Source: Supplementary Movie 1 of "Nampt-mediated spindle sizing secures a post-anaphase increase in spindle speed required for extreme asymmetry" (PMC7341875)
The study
The authors ask what Nampt, an enzyme of the NAD salvage pathway, does in mouse oocytes during meiotic maturation. They lower it with a morpholino that blocks synthesis of new Nampt protein, and follow living oocytes by time-lapse imaging.

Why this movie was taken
It is part of the first description of Nampt-depleted oocytes, which are compared elsewhere with uninjected oocytes, control-morpholino oocytes and oocytes given back recombinant Nampt. It shows one oocyte from a 3 to 4-week-old B6CBAF1 female, injected with the Nampt morpholino at the germinal vesicle (GV) stage, held in IBMX (which keeps oocytes arrested at that stage) for at least 20 h, then washed free of it. Single brightfield panel in grey; no fluorescent marker is shown, so spindle and chromosomes are not labelled. The printed clock is hh:mm after IBMX washout, from 00:00 to 08:35; 104 frames, so about 5 min apart (calculated). No scale bar in the frames.

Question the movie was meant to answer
Does an oocyte with reduced Nampt go through meiotic maturation after release from arrest, and if it divides, when, where and into what sizes?

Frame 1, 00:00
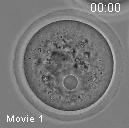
A fully grown mouse oocyte sits inside its zona pellucida, paused in prophase of meiosis I. It is a very large cell that must divide unequally, discarding half of its homologous chromosomes in a small polar body while keeping nearly all of its cytoplasm for the embryo. IBMX blocks phosphodiesterase, so cAMP and PKA stay high and Cdk1 stays off. Washing it out normally lets Cdk1-cyclin B activate, the germinal vesicle (GV) break down, and a spindle assemble and move by actin to the cortex, where cytokinesis cuts off the polar body. Nampt makes NMN, the precursor of NAD, which supports energy metabolism and sirtuins. The morpholino stops only new synthesis, so remaining Nampt depends on protein turnover during the arrest. The test is whether lower Nampt alters resumption, spindle placement or division.

At washout the oocyte is still arrested and looks healthy: it is round, with a smooth cortex, granular cytoplasm and no polar body. The sharp round body, about a sixth of the cell's diameter, is most likely the nucleolus, and the smoother, organelle-poor zone around it the GV, whose envelope is hard to trace here. This nucleus lies off-centre, which may matter for where the spindle forms.

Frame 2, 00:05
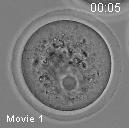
The oocyte is still arrested in prophase five minutes after washout. The nucleolus is still a single intact round body in the same off-centre place within the cell, and the cortex remains smooth and circular. Its broader, softer rim most likely reflects a small change in focus as the whole oocyte shifted, so it should not be read as the nucleolus starting to dissolve. The smoother, organelle-poor zone also persists, mainly on the side of the nucleolus facing the cell centre, which fits a GV that is still closed.

A lag is expected at this point: residual IBMX has to leave, phosphodiesterase must lower cAMP, and PKA's hold on Cdk1 must be lifted before the envelope breaks down. In other mouse oocytes that usually takes about one to two hours, so this says nothing yet about Nampt. The organelle clusters look slightly rearranged, perhaps through ordinary cytoplasmic stirring, but the focus change could explain that too.

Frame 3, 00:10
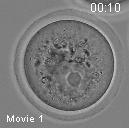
The oocyte is still arrested, but its nucleolus has moved inward. The whole cell drifted and turned slightly, and most organelle clusters kept roughly their arrangement. The nucleolus, however, now lies closer to the cell centre, by about 4% of the cell's diameter, which the small in-plane turn cannot explain.

Either the nucleolus moved inside the GV, or the whole GV was nudged toward the centre. In other mouse oocytes, actin-driven stirring of the cytoplasm pushes and shakes the nucleus and helps centre it, so that is a plausible source. With the envelope still hard to trace, the two cannot be separated, and a slight roll of the cell could contribute. One five-minute step also does not establish sustained centring.

The nucleolar outline looks a little less circular and its halo is thinner, but it remains a single intact body, and a focus change could account for this. Nothing indicates that Cdk1 has yet opened the GV.

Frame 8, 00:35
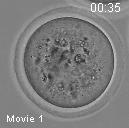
The oocyte has resumed meiosis: its nucleolus, still a distinct body at 00:10, is gone by 00:15 and does not return. Nearby organelle clusters stay recognisable, so a focus shift is an unlikely explanation. Nucleolar loss is the usual brightfield sign of GV breakdown, so Cdk1-cyclin B has probably switched on, opening the envelope and dismantling the nucleolus. In hindsight, the blurred, less circular nucleolus at 00:05-00:10 may have been early disassembly, and my one-to-two-hour lag does not hold here.

What follows is slower. The former nuclear area stays relatively smooth at first, then organelle clumps edge into its margins, and two clumps beside it come together by about 00:25. This probably reflects cytoplasm mixing into the opened nucleus, where a spindle should begin to assemble, though it cannot be seen. The cell remains round, without a polar body. Lowered Nampt therefore did not prevent resumption in this oocyte; whether it altered the timing needs the controls.

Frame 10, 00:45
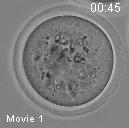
The oocyte stays in the quiet stretch after probable GV breakdown, with no visible step forward in these ten minutes. The nucleolus has not returned, which strengthens the reading that it was dismantled rather than briefly out of focus. The larger organelle clumps keep their neighbours as the whole cell drifts slightly. Individual clumps change outline from one time point to the next, which could be local jostling or slight focus changes, so there is no sign of large-scale streaming.

A smoother, organelle-poor patch persists just off the cell centre, bordered by these clumps. It may be what remains of the nuclear area. In other mouse oocytes, chromosomes at this stage gather among many microtubule-organizing centres, which slowly build a spindle over hours, so a still-looking cell is expected. The cortex is round and smooth, with no bulge or furrow, and nothing yet shows an effect of lowered Nampt.

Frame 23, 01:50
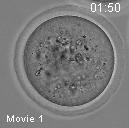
The oocyte is probably in early prometaphase I, building its spindle while the cytoplasm slowly rearranges around it. The smoother, organelle-poor patch persists just off the cell centre. Beside it, two neighbouring clumps gradually part: the granular one shifts by about 7% of the cell's diameter, mostly sideways along the cortex and only about 3% nearer to it, while its darker partner stays nearly in place. A granular group on the opposite side ends about 5% nearer the cortex, whereas the large clumps along the patch's other border mostly hold their positions. This is selective, slow movement, not whole-cell drift or bulk streaming.

One possibility is that a growing microtubule array is excluding or pushing organelles, although the sideways shift does not suit a simple outward push; actin-driven jostling or a slight roll of the cell could also contribute. Faint streaks in the patch are too inconsistent to call a spindle.

The cortex remains smooth and round, with no bulge or furrow. In other mouse oocytes, spindle assembly takes hours, so this quiet surface reveals no Nampt defect yet.

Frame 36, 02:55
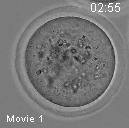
The oocyte is probably still in prometaphase I, now about 2 h 40 min after likely GV breakdown. In other mouse oocytes, microtubules at this time are being sorted into a bipolar spindle, before or just as it moves toward the cortex. The organelle-poor patch persists near the cell centre while its border is remodelled. Two clumps on one side come together by about 02:20 and stay close. On the opposite side, the large clump loosens into an arc, and the granular clump beyond it shifts a further 7% or so of the cell's diameter toward the cortex.

Converging and parting clumps argue against a simple outward push. Actin and microtubule forces probably act together, although slight rolling could contribute. A small ring-like body sharpens near the patch from 02:35; it is too small for the former nucleolus and is more likely a vesicle or droplet coming into focus.

The patch could hold the spindle, but no outline or directed migration is visible. With the cortex still round and unfurrowed, lowered Nampt has no visible effect so far.

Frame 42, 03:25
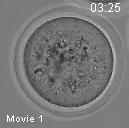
The oocyte is probably still assembling or beginning to position its meiosis I spindle, about 3 h 10 min after likely GV breakdown, with no visible commitment to a division site. Its organelles are rearranging locally. The arc beside the patch gradually breaks up, mostly after 03:05, leaving a dark remnant next to the small ring-like body, and the clump across the patch becomes more compact as a neighbouring vesicle-like body fades. Allowing for slight whole-cell drift, most other clumps keep their positions to within a few percent of the cell's diameter. The earlier movement of granules toward the cortex does not clearly continue.

This fits continuing actin- and microtubule-driven jostling, although organelles leaving the focal plane could explain part of the fading. The patch stays near the centre, so if it holds the spindle, migration has not become apparent. The cortex remains round and unfurrowed. In other mouse oocytes polar body extrusion comes hours later, so this is not evidence of a Nampt defect.

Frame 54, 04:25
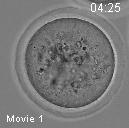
The oocyte is probably still in late prometaphase or approaching metaphase I, about 4 h 10 min after likely GV breakdown, with organelles regrouping around the patch but no visible choice of division site. The small ring-like body loses its distinct outline by about 03:45, and a compact clump takes shape close to that border by 04:05 and persists; whether the ring joined it cannot be followed. The dark clump near the cortex shrinks and ends about 3-4% of the cell's diameter further inward, while the dark spot below it and the clump across the patch stay nearly in place once drift is allowed for.

This inward step, after earlier movements outward, again argues against a simple push from a growing spindle. In other mouse oocytes, mitochondria and ER gather around the meiotic spindle, so clumps collecting along the border could reflect that, but the organelles are unlabelled here. The patch remains near the centre and the cortex round, so neither migration nor a Nampt-related defect is evident yet.

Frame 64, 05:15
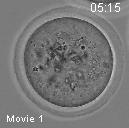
The oocyte is probably at or near metaphase I, about 5 h after likely GV breakdown, and has still not visibly committed to a division site. In other mouse oocytes the spindle becomes bipolar over 3-4 h and moves to the cortex between 4 and 7 h (PMC6168559).

Here the organelles continue to sort locally. A granular cluster begins to separate from a dark clump near the cortex by about 04:45 and ends only a few percent of the cell's diameter nearer that cortex, while a compact clump forms on that side of the patch by 05:05. Vesicle-like bodies sharpen within the patch, but its smooth zone continues past them toward the opposite cortex, ending at a band of granules about a quarter of a diameter short of it.

This organelle-poor zone is where a spindle could lie, but cytoplasm that simply lacks coarse organelles would look the same, and slight rolling or focus change could alter its outline. The zone shows no sustained shift toward the cortex, which remains round and unfurrowed. A delay caused by lowered Nampt cannot be inferred.

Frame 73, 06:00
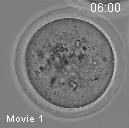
The oocyte is probably in metaphase I, and its organelles now frame the zone where the spindle may lie without showing that it moves. The scattered granules between the zone and the nearest cortex separate into a bright vesicle on one side and a dark clump on the other by about 05:40, and by 06:00 the clump has thinned into a line along the zone's margin. The zone between them was already smooth at 05:15, however. Its outer edge stays about 25-28% of the cell's diameter from the centre, so any outward step is only about 3%, small enough for granule jostling or a slight roll to explain.

A compact spindle excluding organelles and lining them up along its sides would fit this arrangement. In other mouse oocytes the spindle moves to the cortex 4-7 h after GV breakdown (PMC6168559), so migration could be under way here, but an unlabelled spindle pole could pass among the granules without displacing the zone's visible edge.

The zone has not reached the cortex, which is still round and unfurrowed. Neither successful nor failed migration, nor any effect of lowered Nampt on it, can be read from these frames.

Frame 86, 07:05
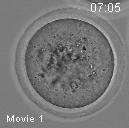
The oocyte, now about 6 h 50 min after likely GV breakdown, is probably still in metaphase I, and its organelles close in on the smooth zone rather than clearing a path toward the cortex. The bright vesicle and dark clump that flanked the zone gradually converge across its outer end: their separation falls from nearly a fifth of the cell's diameter to less than a tenth. Mostly after 06:25, the inner edge of the granules also draws inward, from about 26% to about 21% of a diameter from the centre. They now cap the zone, still about a quarter of a diameter short of the nearest cortex.

A rounded smooth area behind them is recognisable at 06:20 and 06:55, but less distinct by 07:05. Organelles gathering around a spindle pole could produce such a cap, but so could cytoplasm filling a clear space or a slight roll of the cell, and a spindle moving out of the focal plane would be missed.

The round, unfurrowed cortex gives no sign of anaphase or cytokinesis. In other mouse oocytes anaphase and polar body extrusion follow 7-9 h after GV breakdown (PMC6168559), so this does not reveal a Nampt-related delay.

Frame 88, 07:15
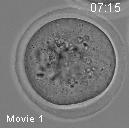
The oocyte has left its quiet phase: its cortex has begun to deform, probably as it enters anaphase I and prepares to divide. It is still round at 07:10, but by 07:15 one broad sector has flattened, drawing inward by about 4% of the cell's diameter and widening the space beneath the zona. The cell is now slightly elongated across the opposite axis. Most tracked organelle clumps shift away from that sector, by about 4-7% of a diameter.

Local actomyosin contraction, switched on as Cdk1 activity falls, could pull in the cortex and displace the cytoplasm. The flat sector lies to one side of the smooth zone's outer end, so it may be an early, one-sided furrow, but neither a cleft nor a polar body is visible. Nor does any part of the cortex bud outward. In other mouse oocytes the anaphase spindle pushes into the cortex and raises a protrusion before the furrow tightens (PMC6168559), and a mock-depleted oocyte of this study buds within 5 min of anaphase onset, so this oocyte may be skipping that step. A general change in cortical tension remains possible; rolling alone would not flatten a round cell. Lowered Nampt has not prevented this apparent step toward division.

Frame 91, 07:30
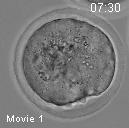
The oocyte now appears to be starting cytokinesis, having moved from a broad flattening to a localised pull on the cortex. The sector straightens further by 07:20, small membrane ruffles appear along it by 07:25, and by 07:30 a shallow notch has formed there, with a small bleb beside it in the space under the zona. This supports the early-furrow reading at 07:15. An actomyosin ring probably gathers the membrane as it contracts, while pressure lifts blebs where the cortex is weakly attached; anaphase itself cannot be seen.

The cortex also becomes slightly uneven elsewhere, including on the roughly opposite side, so tension may be changing across the whole cell. Organelles near the notch regroup, whereas the dark spot on the far side hardly moves.

No polar body has been cut off. If the opposite unevenness is the furrow's other side, the plane would lie far from the cortex and give an unusually large polar body, but that is still a guess.

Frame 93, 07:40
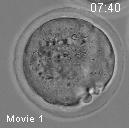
The oocyte is in cytokinesis, with its furrow now sharper and more clearly two-sided. By 07:35 the notch has become a cleft and its bleb has enlarged. By 07:40 that bleb is a rounded, narrow-necked body and a second sits on the cleft's other lip. These are probably cytoplasm squeezed out as the actomyosin ring contracts, and are far too small to be the polar body.

On the roughly opposite side, the cortex shows a step at 07:35 and a slight dent with a dark inner fold at 07:40. A smoother band now runs between it and the cleft, and the bright vesicles that lay there have gone from view. This strengthens my guess that the plane lies deep: the cap beyond it spans about a quarter of the cell's diameter. Organelles clearing from an anaphase midzone would fit, but focus could contribute.

The larger side's flattened cortex rounds out again. Separation is incomplete, so the final sizes, and any link to lowered Nampt, remain open.

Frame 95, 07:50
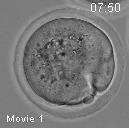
The oocyte's cleavage furrow is now cutting into the cytoplasm, its clearest advance so far. The ragged cleft deepens by 07:45, and by 07:50 paired bright and dark edges, probably two facing membranes, run inward for about a fifth of the cell's diameter. This fits continued actomyosin ring contraction. The smaller side's lip rounds into a smooth lobe and its bleb is no longer distinct, while the other bleb flattens against the larger side. In other cells, blebs shrink as actin and myosin rebuild their cortex.

Ingression is strongly one-sided. The opposite dent shows as a step at 07:45 but smooths out by 07:50, weakening my case that it marks the furrow's other side. A dark oblique line now meets the cortex nearer the lobe; if that is the boundary, the polar body would be smaller than I guessed, though a surface fold or focus change is possible.

Most organelle clumps stay on the larger side, but the two parts are still joined, so final sizes remain open.

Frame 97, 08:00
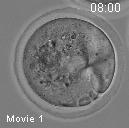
The oocyte's cleavage furrow is deepening and now appears to converge on a point inside the cell. The cleft edges reach inward about 30% of the cell's diameter by 08:00. The oblique line from the other side persists, sharpens and meets them, so a passing focus effect is less likely. An actomyosin ring tightening around the spindle midzone could produce this junction. A smooth, organelle-poor area opens on the larger side by 07:55 and tapers toward it, perhaps around the spindle remnant; nearby clumps draw back by up to 8% of a diameter.

If the oblique line is the boundary, the polar body is a cap about 40% of the cell's diameter across, large for a mouse oocyte. A second dark edge at the junction continues along the organelle border, so the cap could be larger still.

The larger side's lower cortex flattens at 07:55, then rounds again, while two bleb-like compartments lie against it near the cleft. Neither complete separation nor a Nampt effect on final size is established yet.

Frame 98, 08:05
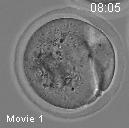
The oocyte's furrow advances again, and the division plane now reads as one nearly continuous boundary cutting off a large cap. The two facing membranes straighten and reach inward about 40% of the cell's diameter, ending at a dark knot that may be where the ring is still tightening. Beyond it, a dark edge carries on along the organelle border toward the opposite cortex. The oblique line I treated as a possible boundary at 08:00 has gone, so it was more likely a transient surface fold.

The cap is now about a quarter of a diameter deep and, if the edge reaches the cortex, roughly three-quarters across, so the polar body is likely to be unusually large. A spindle midzone lying this deep would explain it, through a spindle too far from the cortex, an unusually long spindle, or an anaphase spindle that never pushed outward. In other mouse oocytes large polar bodies can form even from cortical spindles when that push fails (PMC6168559). The compartments beside the cleft lose their outlines as the larger side rounds out, probably through bleb retraction, and the smooth area tapering to the old junction disperses. Separation is still unproven, and linking the size to lowered Nampt needs the controls.

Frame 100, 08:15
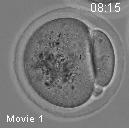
The oocyte has brought its furrow through from both sides, and cytokinesis now looks nearly complete. By 08:10 the cortex opposite the original cleft has indented sharply where the dark edge met it, and the knot is gone. A continuous boundary crosses the cell. By 08:15 the cap's ends have rounded, leaving a lens-shaped polar body against the oocyte's flattened side. This fits final closure of the actomyosin ring followed by cortical tension rounding each part, though a thin midbody bridge could persist unseen.

The boundary confirms the deep plane I doubted at 07:50. The polar body is about 60% of the original diameter long (less than my three-quarters) and nearly a quarter deep: still unusually large. The midzone therefore probably lay deep, but that does not mean the whole spindle stayed away from the cortex. In a labelled Nampt-depleted oocyte of this study the outer pole comes close to the cortex, yet the spindle spans about half the cell, against about a third in the mock-depleted one. Most visible organelle clumps remain in the oocyte, so division is still unequal. A small rounded body at the first cleft is probably a bleb or pinched-off fragment. Blaming Nampt loss needs the controls.

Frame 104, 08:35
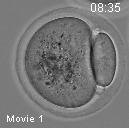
The oocyte has settled into two stable parts, with no sign of the furrow reopening, which supports completed or nearly complete cytokinesis. The polar body keeps its length, about 60% of the original cell diameter, but thickens slightly, from 22% to 25%, and its ends pull away from the oocyte, widening the cleft most clearly at one end. Cortical tension is probably rounding it, while the oocyte's contact face curves slightly inward where they press together under the zona. The small body at the first cleft persists until 08:30, then loses contrast, so it may be shrinking or leaving focus. Organelle clumps shift slightly but remain mostly in the oocyte.

This oocyte therefore resumed meiosis and divided, with furrowing from about 07:15 to 08:15. The polar body's cross-section is about a fifth of the oocyte's, against about an eighth in other young mouse oocytes matured in culture (PMC10239409), so the division is unequal but less so than normal. A midzone left deep in the cell is my leading explanation, whether from poor migration, a long spindle or a missing outward push; the unlabelled movie cannot choose between them. Chromosome segregation, metaphase II arrest and a causal role for lowered Nampt are not shown here.

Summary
A mouse oocyte divides unequally when its meiosis I spindle reaches the cortex and, in anaphase, pushes outward into a bud that actomyosin pinches off as a small polar body. This Nampt-morpholino oocyte begins arrested, with an off-centre nucleolus (00:00). Its nucleolus disappears by 00:15, so Cdk1-cyclin B has probably opened the germinal vesicle. For seven hours the cell stays round while its organelles regroup, consistent with spindle assembly. A smooth, organelle-poor zone on the side of the future polar body is clear from about 02:00. Its outer edge stays about a quarter of a diameter short of the cortex from 05:00 to 06:15, then granules close in on it. It may hold the spindle, which is unlabelled, but it gives no evidence for or against migration.

No outward bud precedes division. The cortex flattens at 07:15, notches by 07:30 and blebs beside a deepening cleft at 07:40. The furrow advances mainly from that side until the opposite cortex indents sharply at 08:10. By 08:15 a large polar body appears separated, and the two parts stay stable to 08:35.

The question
The movie answers clearly for this oocyte, but only partly for Nampt. The cell resumes meiosis (nucleolus lost by 00:15) and divides, with furrowing from about 07:15 and apparent separation by 08:15. The plane lies about a quarter of a diameter inside the cell, producing an organelle-poor polar body about 60% of the original diameter long, with about a fifth of the oocyte's cross-section at 08:35. In other young mouse oocytes that share is about an eighth (PMC10239409). Asymmetry is therefore reduced, not lost. A deep midzone could come from poor migration, a long spindle or failed outward movement in anaphase; in other mouse oocytes the last can give large polar bodies even from cortical spindles (PMC6168559). In this study's labelled Nampt-depleted oocyte the spindle's outer pole comes close to the cortex but the spindle spans about half the cell, which favours the second for that cell. One oocyte without a depletion measurement cannot show that lowered Nampt caused this or altered the timing; spindle position, chromosome segregation and metaphase II arrest are unseen.

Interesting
1. The furrow is strongly one-sided: it starts at 07:15, but the opposite cortex indents sharply only at 08:10. In other mouse oocytes, off-centre spindles lying at an angle to the cortex furrow only the nearby side, whereas central ones furrow both sides together (PMC6168559), so a tilted spindle is a good candidate; uneven contractility is another. I am confident of the sequence in this plane, not its cause. Three-dimensional imaging of myosin II and microtubules would test both.

2. The polar body contains few coarse organelle clumps despite its size (08:35), and clumps shifted away from the flattening cortex at 07:15. The oocyte may actively retain organelles, or cortical contraction may displace them. I am fairly sure of the pattern, but focus could hide some. Labelling mitochondria, ER and lipid droplets, then perturbing actin, would help.

3. The polar body forms in a direction well away from the nucleus's initial off-centre position (00:00 versus 08:35), but on the side of the smooth zone seen from about 02:00. The axis may thus have been set early, after nuclear opening, with the spindle assembling away from the old nuclear position. Several organelle landmarks kept their places until about 07:05, so a large roll before division is unlikely. I have low to moderate confidence. Tracking chromosomes and a fixed cortical mark from arrest to anaphase would test it.

